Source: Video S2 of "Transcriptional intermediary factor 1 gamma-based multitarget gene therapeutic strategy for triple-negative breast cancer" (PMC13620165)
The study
The authors deliver a codon-optimized human TIF1γ gene (opti-hTIF1γ; TIF1γ, also called TRIM33, is a transcriptional regulator and E3 ubiquitin ligase) to triple-negative breast cancer (TNBC) cells, patient biopsy tissue and mouse models, and test what it does to the cancer cells.

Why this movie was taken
It is the opti-hTIF1γ half of a pair; the companion Video S1 shows cells given a mock plasmid encoding tdTomato only. Cultured human MDA-MB-231 TNBC cells were transfected with an opti-hTIF1γ-IRES-tdTomato plasmid. Single panel: bright field (grey) overlaid with tdTomato fluorescence (red), which reports cells expressing the plasmid; cells without red are in the same field. No macrophages were added. Imaged on a Celloger Pro system every 10 min from 24 to 56 h after transfection (32 h); no clock is printed. The yellow box labelled "Representative field" marks the area used in a figure of the paper. Scale bar 200 µm, with a tick at 100 µm.

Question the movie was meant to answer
How do the number, shape and behaviour of tdTomato-positive cells change, if at all, over the imaging period?

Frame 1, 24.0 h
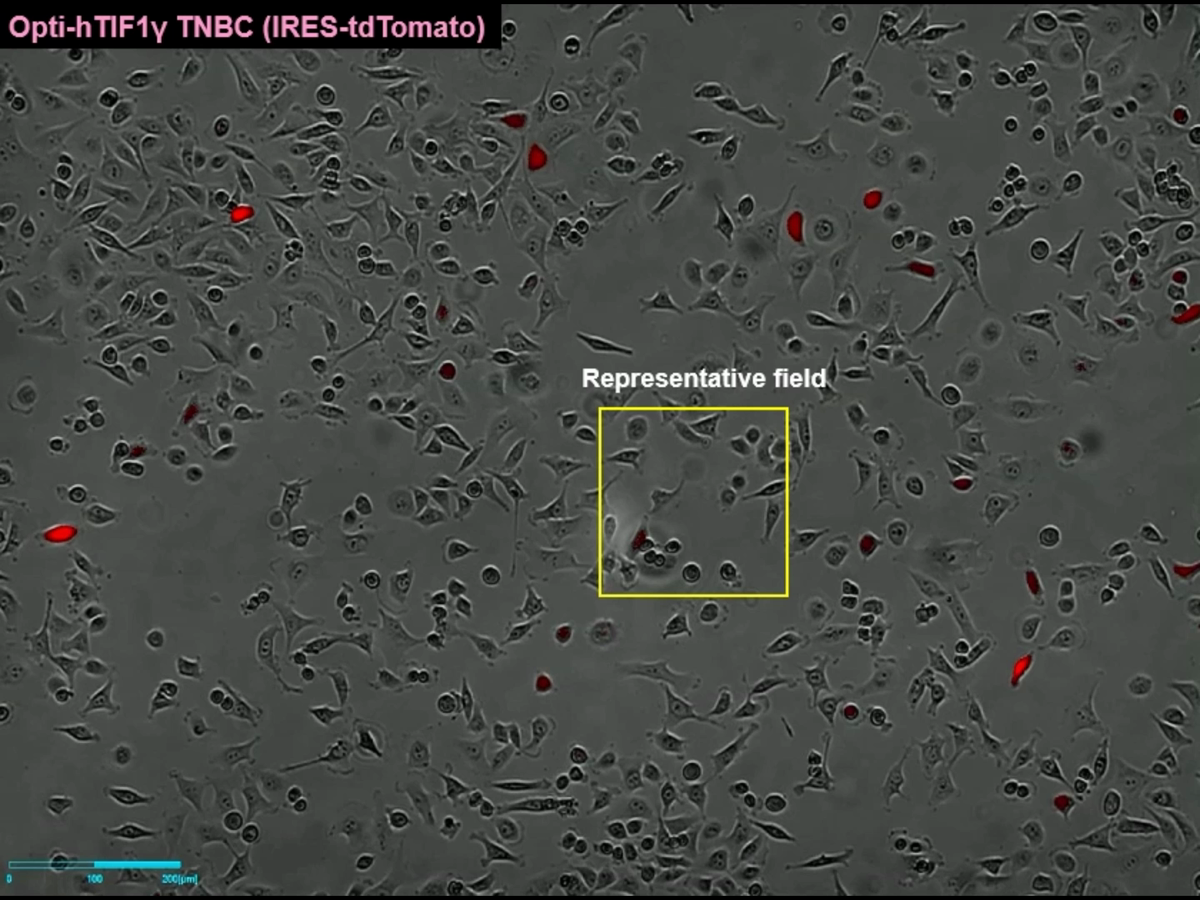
MDA-MB-231 cells are mesenchymal-like, motile breast cancer cells that normally spread, crawl and divide as loosely connected individuals. In other work, TIF1γ, acting mainly in the nucleus, restrains TGF-β signalling by ubiquitinating SMAD4 and binding SMAD2/3 [PMC6783507], a pathway that supports invasiveness in such cells. Here the plasmid puts opti-hTIF1γ and tdTomato on one transcript, with the IRES allowing separate translation of the reporter. tdTomato therefore marks cells expressing the construct and fills their cytoplasm, but it shows neither TIF1γ itself nor its activity. The movie asks whether these cells keep spreading and dividing, or round up and die, beside unmarked neighbours sharing the same medium.

At 24 h, expression is sparse and uneven: roughly two dozen cells among several hundred carry tdTomato, a few brightly and most dimly, probably because plasmid uptake and expression time differ. About half of the positive cells are elongated and still spread; the rest are compact or rounded with few protrusions. Unmarked cells include many flat spindle and stellate cells, yet also numerous rounded single cells and clusters, which could be dividing, poorly attached or stressed by transfection. Rounding is thus not specific to expressing cells, and one frame cannot show whether opti-hTIF1γ has begun to harm them.

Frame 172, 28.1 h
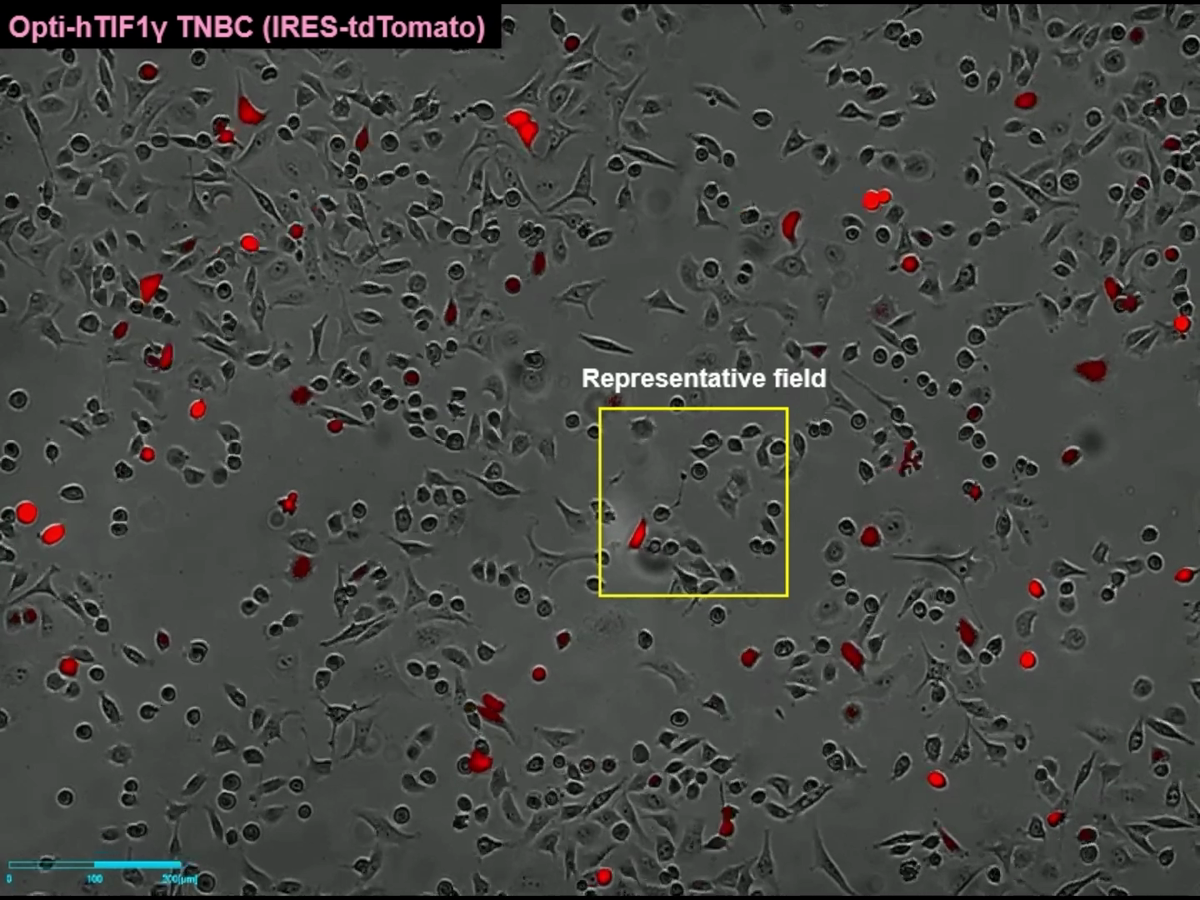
Transfected cells are still accumulating plasmid product. Over four hours, the tdTomato-positive population grows from about two dozen to about sixty, and it rises gradually as previously unmarked or dim cells cross detection and brighten. This probably reflects late plasmid entry into nuclei plus slow tdTomato maturation and build-up more than proliferation, since most new positives appear singly and dim. One bright cell spreads ragged protrusions near 26.5 h and then contracts into a large and a small touching lobe; the unequal sizes favour a bleb over a division.

The culture does still permit mitosis. Left of and below the representative field, a flat unmarked cell rounds at 27.4 h, is cleaved by about 27.6 h, and its two daughters begin to flatten by 28.1 h.

The expressing cells diverge in shape. The cell in the representative field brightens while becoming a slender spindle, and a bright cell among the dense upper-left neighbours rounds and then briefly re-spreads, so rounding is not yet a one-way step to death. Others stay compact; one rounds near 26 h and is knobbly by 27.4 h, consistent with apoptotic blebbing, though no death marker is present. Many unmarked cells also look rounder, so shared transfection or culture stress remains a plausible contributor.

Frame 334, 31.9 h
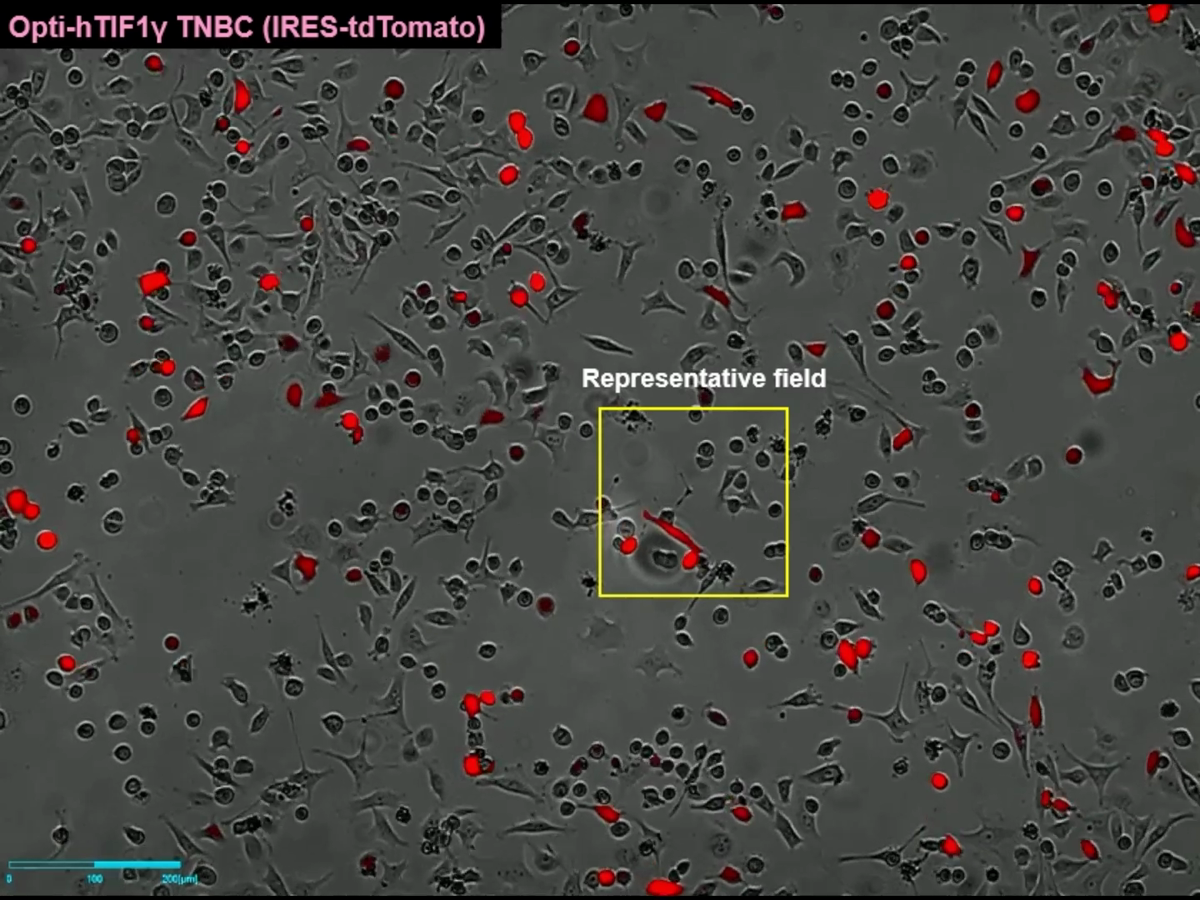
Construct product keeps accumulating while the first expressing cells appear to die. tdTomato-positive cells become more numerous and brighter, still mainly by unmarked cells crossing detection. A lobed positive cell left of the representative field is still bright at 28.4 h, loses its signal by 28.7 h and persists as a dark, granular remnant. That abrupt loss suggests its membrane ruptured and cytoplasmic tdTomato escaped, probably as secondary necrosis after apoptotic blebbing. Just below it, the two unmarked daughters of the recent division flatten into crawling cells by 28.7 h, so the same patch of substrate supports normal mitotic exit.

Other positive cells still remodel. Left of the field, a rounded one re-spreads into a spindle, while in the field the original spindle rounds by 31.3 h as a newly positive neighbour elongates. The earlier small lobe on a bright cell is drawn back by about 29 h, confirming a bleb rather than a division.

Similar granular remnants have multiplied among unmarked cells. Some may have leaked their tdTomato or expressed too little to detect, so this death cannot yet be assigned to opti-hTIF1γ rather than transfection stress.

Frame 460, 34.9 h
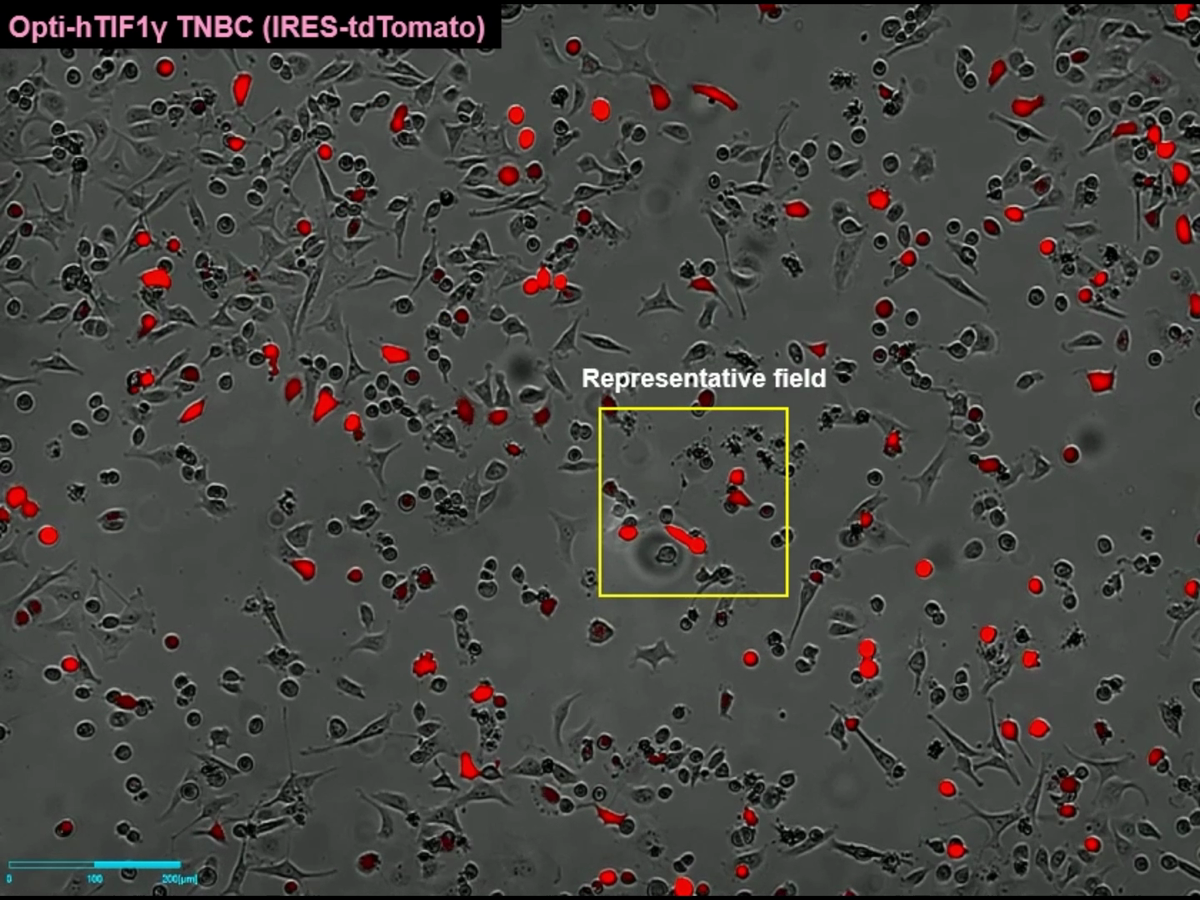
Plasmid expression keeps building, and individual cells now take visibly different courses. Left of the representative field, two dim, spread cells become bright while staying spread, so rising construct output does not immediately make a cell round up. A nearby dim cell instead rounds by about 33 h, brightens and then becomes lobed. Another lobed cell blebs from about 32.4 h yet keeps its tdTomato, as expected while the membrane still holds. Among the dense upper-left neighbours, a bright cell shrivels and loses nearly all its signal between 34.4 and 34.9 h, a second abrupt loss consistent with membrane rupture.

A pair there becomes three bright bodies because a newly positive spindle joins and rounds, not by division.

In the representative field, the spindle shortens as two bodies switch on above it. Smooth, unmarked round cells nearby become granular clusters, so apparent death extends beyond detectable expressers, and transfection stress or undetected expression remain possible causes.

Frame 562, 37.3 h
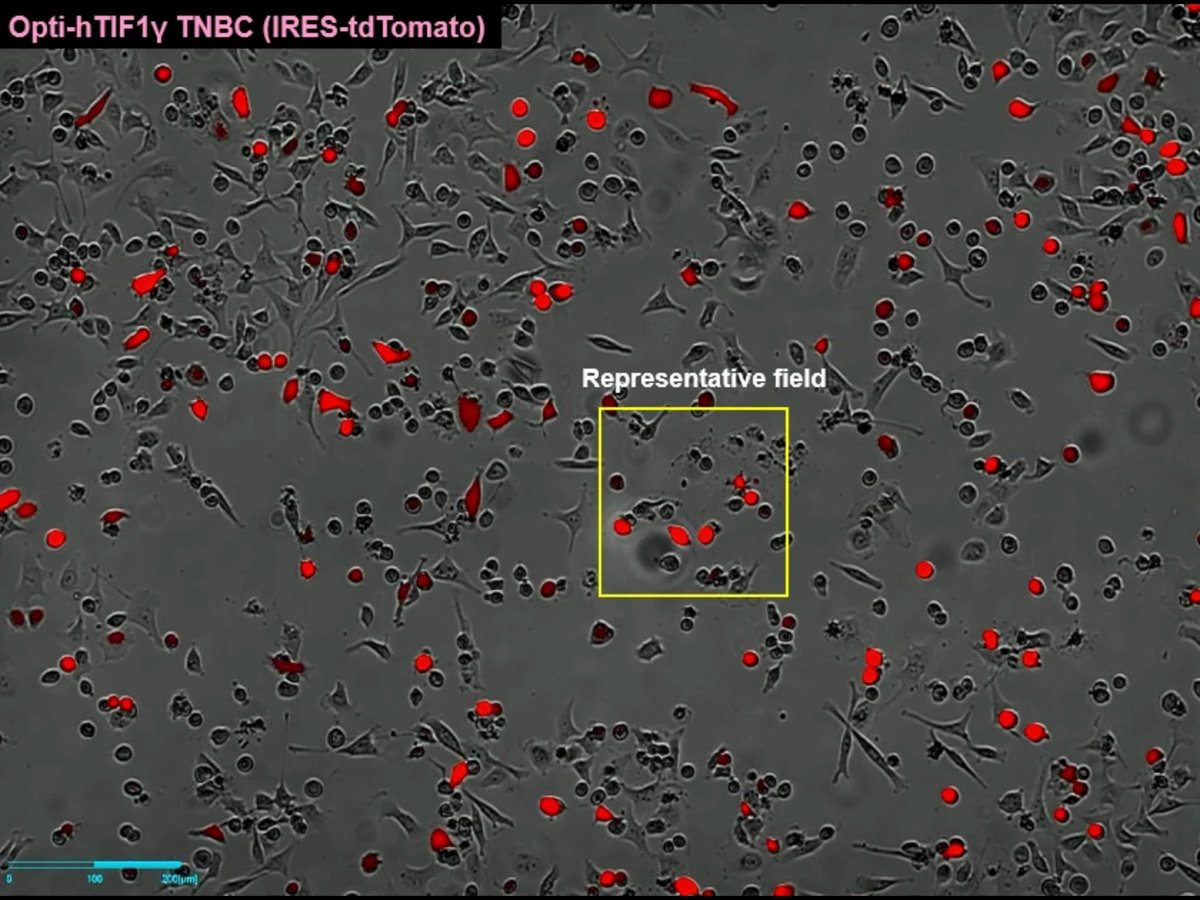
Construct-expressing cells still keep cytoskeletal control while others shrink, so 13 h into imaging expression has not led to one fate. More dim cells join the positive population. Between the dense upper-left cells and the representative field, a newly detected cell appears by about 36.1 h and brightens as it stretches into a spindle. A bright rounded cell higher up regains straight edges, consistent with renewed adhesion.

Left of the field, one expresser probably completes a division. It has been round since about 33 h; it throws out violent blebs at 34.8 to 35.0 h, becomes a straight rod at 35.3 h and is pinched into two similar round bodies by 35.8 h. No second marked cell lies beside it beforehand, and the total marked area rises only slightly on cleavage, as expected when one cell's cytoplasm is shared between two. Without a nuclear marker, splitting into a cell and an unusually large bleb remains possible. Neither body has re-spread by 37.3 h, much slower than the unmarked daughters seen near 28 h, so mitotic exit or re-adhesion looks impaired.

In the field, the spindle and its rounded neighbour separate into two compact cells, probably without dividing. One body above them shrinks into a small, spiky remnant that still holds tdTomato, suggesting apoptotic shrinkage before full leakage. Unmarked granular remnants persist, leaving the cause of death unresolved.

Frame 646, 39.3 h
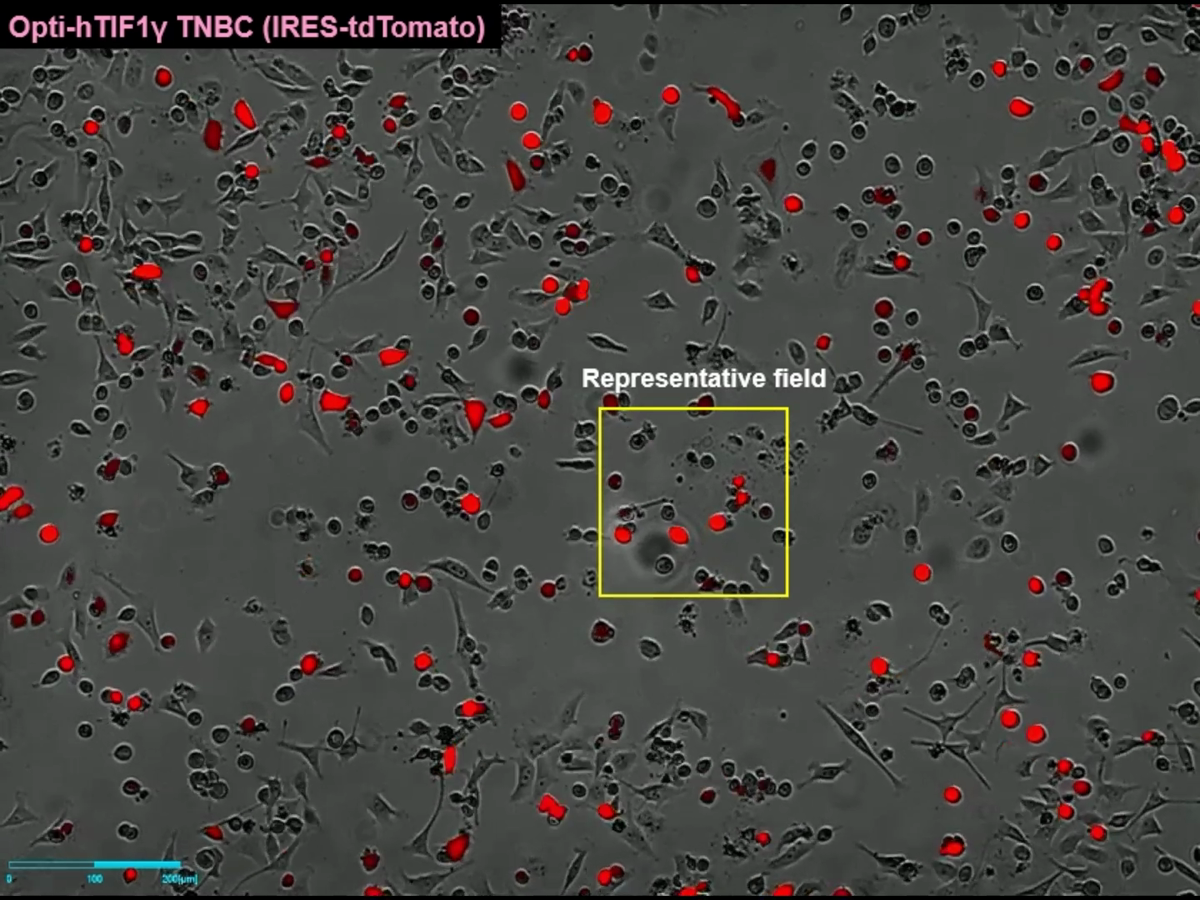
Membrane failure is ending more expressing cells while others adhere and accumulate product. Left of the representative field, a bright round cell turns lobed and loses its tdTomato between 38.0 and 38.7 h, leaving a granular remnant, again as expected for lysis after blebbing. Its touching neighbour, just as bright, stays spread, so reporter level alone does not predict fate. Lower in the culture, two more bright cells collapse and lose most of their signal after about 39.0 h.

A positive spindle nearby rounds within about 20 min near 38 h and remains round without cleaving, making detachment or stalled mitosis more likely than a quick division. Conversely, a spread cell becomes newly positive and brightens, and one of a touching round pair flattens from 38.3 h, showing that rounded expressers can still recover adhesion.

In the field, the second upper body also shrinks but retains tdTomato. Unmarked remnants persist, so the cause of death remains unresolved.

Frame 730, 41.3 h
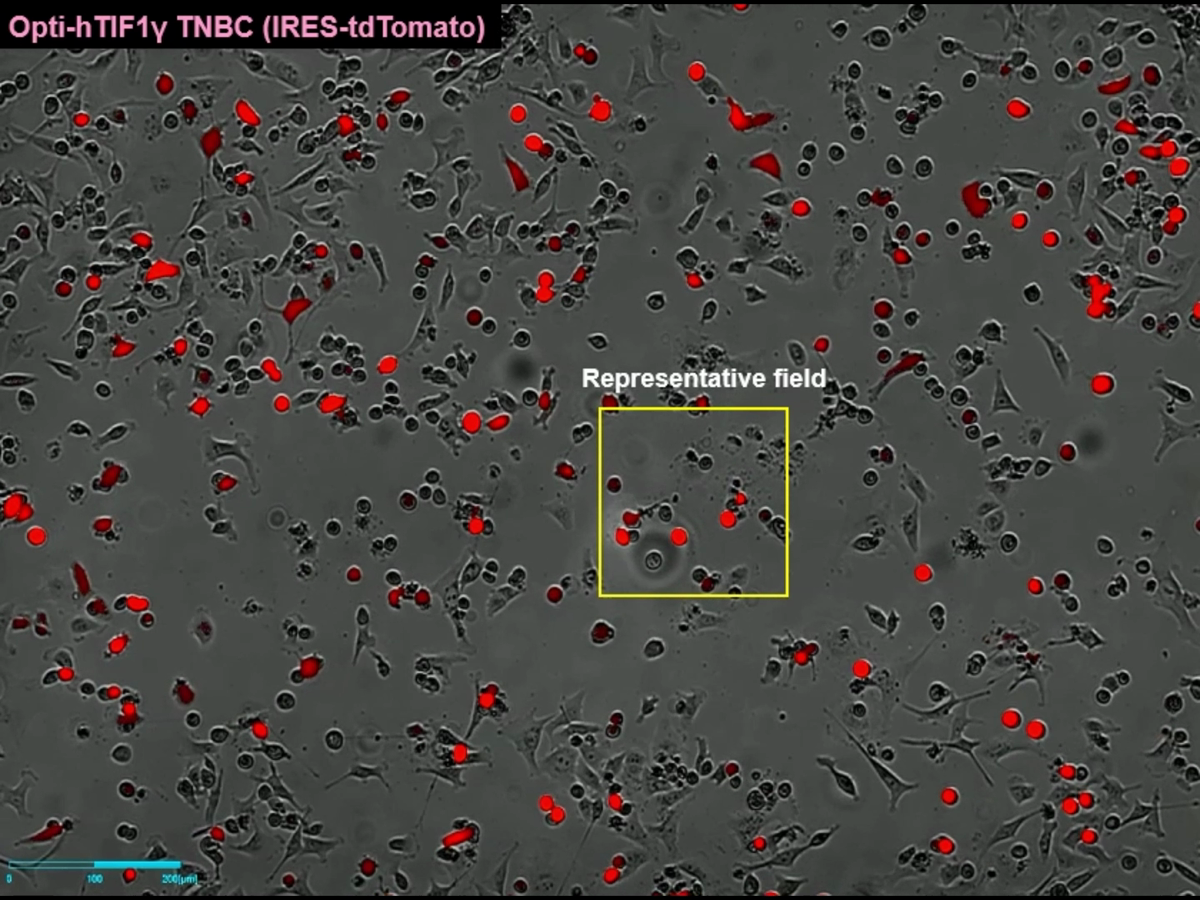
Expressing cells increasingly lose adhesion, and a bright cell's membrane fails, while newly detected cells can still spread. Left of the representative field, a broad bright cell pulls in its edges over about an hour and is round by 40.7 h. Another narrows to a spindle, then rounds within about 20 min after 41.0 h. Both keep their tdTomato, so they have contracted or detached without leaking; neither has cleaved, and mitotic entry remains possible for the later one.

Below them, a bright rounded cell becomes irregular at 40.0 h and loses its signal by 40.3 h, leaving dark granular material. This again fits lysis, faster than shutdown of expression or normal protein turnover could explain.

Up and to the right of the field, a barely detectable cell brightens and stays broadly spread, and a positive spindle above the field crawls on, so expression does not immediately disable the cytoskeleton. Inside the field, the former spindle stays compact, and only one of the two shrunken bodies remains clearly positive. Granular unmarked cells still leave the cause unresolved.

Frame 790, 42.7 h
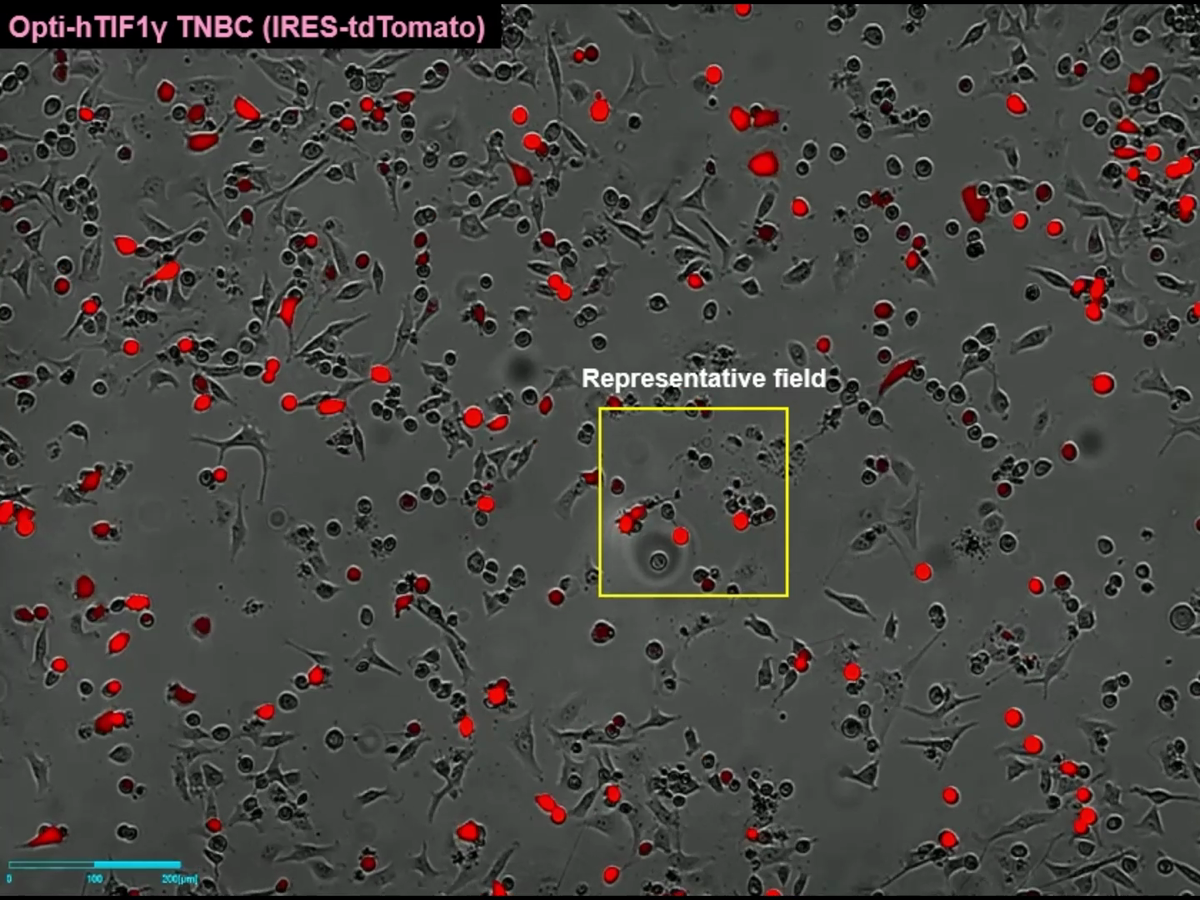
Rounding and blebbing are spreading among the expressing cells, yet several still adhere and remodel. In the dense upper-left culture, a bright, smooth outline lengthens at 42.4 h and resolves into two similar round bodies by 42.5 h. This resembles cleavage, but two separate expressers, one bright and one dim, had come together there around 40.5 h, so stacked neighbours sliding apart explain it better than division. A positive spindle at the far left shortens slowly and is nearly round by 42.7 h without cleaving.

Between the upper-left cells and the representative field, a dim, smooth round expresser becomes knobbly by 41.8 h and keeps weak signal, consistent with blebbing before full leakage. Because it was dim, strong reporter output is not required for this change.

In the field, a bright round cell turns lobed, and the remaining small shrunken body is no longer distinct.

The broad cell above and to the right brightens without rounding, while an unmarked stellate cell left of the field extends long processes. The shared medium therefore still permits spreading, although stressed unmarked cells keep the cause unresolved.

